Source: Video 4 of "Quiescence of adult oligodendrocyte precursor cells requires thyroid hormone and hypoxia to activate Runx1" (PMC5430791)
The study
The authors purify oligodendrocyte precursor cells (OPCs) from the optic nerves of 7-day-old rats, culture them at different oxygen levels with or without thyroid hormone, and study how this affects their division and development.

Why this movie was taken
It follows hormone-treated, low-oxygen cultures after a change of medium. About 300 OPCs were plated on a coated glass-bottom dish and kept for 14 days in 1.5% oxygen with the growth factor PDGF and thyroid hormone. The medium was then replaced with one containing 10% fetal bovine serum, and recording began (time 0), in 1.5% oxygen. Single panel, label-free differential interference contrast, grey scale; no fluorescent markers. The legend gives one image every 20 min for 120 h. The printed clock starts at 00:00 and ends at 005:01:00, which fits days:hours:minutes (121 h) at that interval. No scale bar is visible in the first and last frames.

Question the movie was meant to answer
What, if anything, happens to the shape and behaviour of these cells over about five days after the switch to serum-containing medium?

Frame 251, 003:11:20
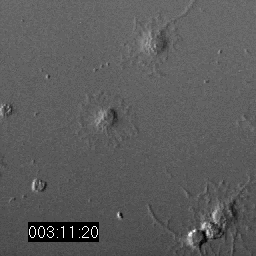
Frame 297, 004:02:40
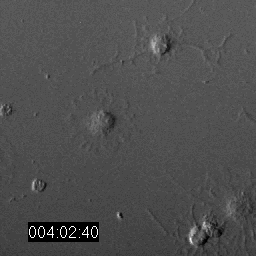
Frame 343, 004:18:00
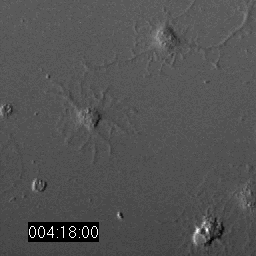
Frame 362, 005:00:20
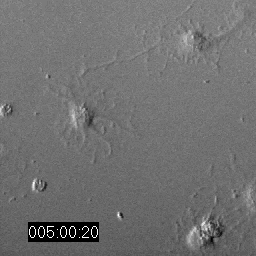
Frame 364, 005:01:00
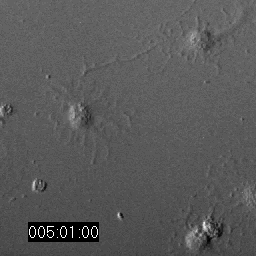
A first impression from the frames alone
Process contact with debris appears selective: one cell hauls particles in, the other touches one and leaves it. Seen: three particles fixed since the switch lie undisturbed at frame 260. By frames 270-281 an arm of the upper right cell has grown along them, and they have left their places; one sits partway along the arm. Around frame 332 an arm of the upper left cell reaches a similar-sized particle that had also been fixed since frame 1. That particle is still in place at frames 343, 353 and 364. Contact alone therefore does not seem enough to move a particle. Established: OPCs can ingest axonal material in mouse cortex (PMC9889886), and retrograde actin flow can carry bound surface objects inward. Inference: the two cells may differ in phagocytic or adhesive state, or the particles may differ in composition or attachment (cell fragments versus dirt). Selective clearing of substrate debris by OPC-derived cells after serum would be new here.

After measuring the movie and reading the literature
Glial arms reel in debris; choosiness untested
In one culture movie the arms of a single glial cell displaced 5 of 5 stuck specks they reached, reeling at least three toward its body, while a neighbour's arm touched 1 speck for an hour or less without moving it, which is too few contacts to show that the cells choose.

The tests that selectivity needs cannot be run on this movie: repeated contacts by both cells with comparable specks. What exists is one cell that displaced 5 of 5 specks its arms reached and a neighbour that displaced 0 of 1. If the cells did not differ, that split has a 1 in 6 chance, and cell and speck are confounded.

The hauling itself is real. Three specks in a row held still for about 88 hours after serum was added. An arm of the upper right cell reached them and they left nearest first, at frames 266, 267 and 278. Compact spots then travelled along the arm to the cell body, the last stalling for about 7 hours. Such spots appear on this arm in 0 of 25 frames before, 32 of 40 during and 2 of 59 after, so they are not its usual swellings. Identity between 20-minute frames is inferred from order, and a spot reappears near one old position at 273-274. The same cell's opposite arm displaced two more specks by 283; their fate is unseen. Among specks no arm approached, 16 of 17 stayed and one shifted slightly.

The first reader's contrast case is partly right, at the wrong time. At frame 332 the left arm is not touching its speck. At 342-343 it is, and the speck does not move. That touch is brief, an hour or less, but displaced specks left within about 1-4 frames of clear contact, so brevity alone does not explain the difference. The spared speck has the highest contrast and may be stuck harder; adhesion was not measured. Contact timing for two displaced specks also depends on the detector used.

Seen: arm arrival, displacement and inward travel. Untested: adhesion, retrograde flow or retraction, ingestion, and speck composition. The likeliest account is pickup of loosely attached specks without choice.

The paper uses this movie only for the change to type-2 astrocytes; Figure 3, its text and the searched supplement do not mention specks. The other three movies offer no usable contact. Astrocyte processes dragging dead cells to the cell body are already published (PMC3312890), as are OPC phagolysosomes (PMC9889886) and inward carriage on protrusions (PMC2518865). What remains is a single-cell instance of a known behaviour in an OPC-derived cell.

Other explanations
1. Speck difference (D larger, harder stuck or inert), as the main cause: about 10%. For: D has the highest contrast of the six (104 versus 37-73) and did not move when touched. Against: one touch; contrast is not adhesion.
2. Cell difference (phagocytic or adhesive state): about 8%. For: 5 of 5 versus 0 of 1. Against: exact chance 1/6, and cell and speck are confounded.
3. Spots are arm organelles or swellings and the specks are merely masked: about 4%. For: the arm has swellings and a spot reappears at B's old place at 273-274. Against: 0/25, 32/40 and 2/59 frames with spots before, during and after; the original positions stay empty.
4. Drift, flow or focus: about 3%. For: one uncontacted speck shifted 3 px. Against: 16 of 17 stayed; departures follow arm arrival.
Surface carriage versus internalisation cannot be separated in DIC.

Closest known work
Nearest, opened: PMC3312890 (passages). Cultured mouse astrocytes: time-lapse shows processes adhering to dead cells and dragging them to the cell body, and engulfing debris. Same: contact, then hauling to the soma in vitro. Different, hence what is left as new: an OPC-derived rat cell in 1.5% O2 after serum, substrate-fixed specks taken nearest first, a 7 h stall; here n=1 cell and engulfment is not shown.
PMC9889886 (opened, passages): OPCs contain phagolysosomes with axonal material, including staining of cultured OPCs; static, no hauling.
PMC2518865 (opened, passages): particles on HeLa protrusions carried inward at actin retrograde-flow rate, with bead precedents cited; same candidate mechanism, different cell and particle.
PMC7667883 (abstract only): astrocyte processes extend to engulf microglial debris.
PMC3791455 (abstract only): macrophage filopodia lift surface-bound particles.

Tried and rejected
My first reading, that the left arm never had a real contact with D, was too strong: the first ring test (percentile) missed it, the maximum tests gave frame 342, and a local test plus direct view give 341-343. Rejected that contact was always too short. Rejected dish drift and ordinary arm swellings. Contact timing for B and C depends on the detector. Speck J was no use as a contact control: no process reaches it in sampled frames. Speck (23,144) is too faint to score. Not possible here: repeated contacts by the left cell, exchange of specks between cells, composition, adhesion, or internalisation.

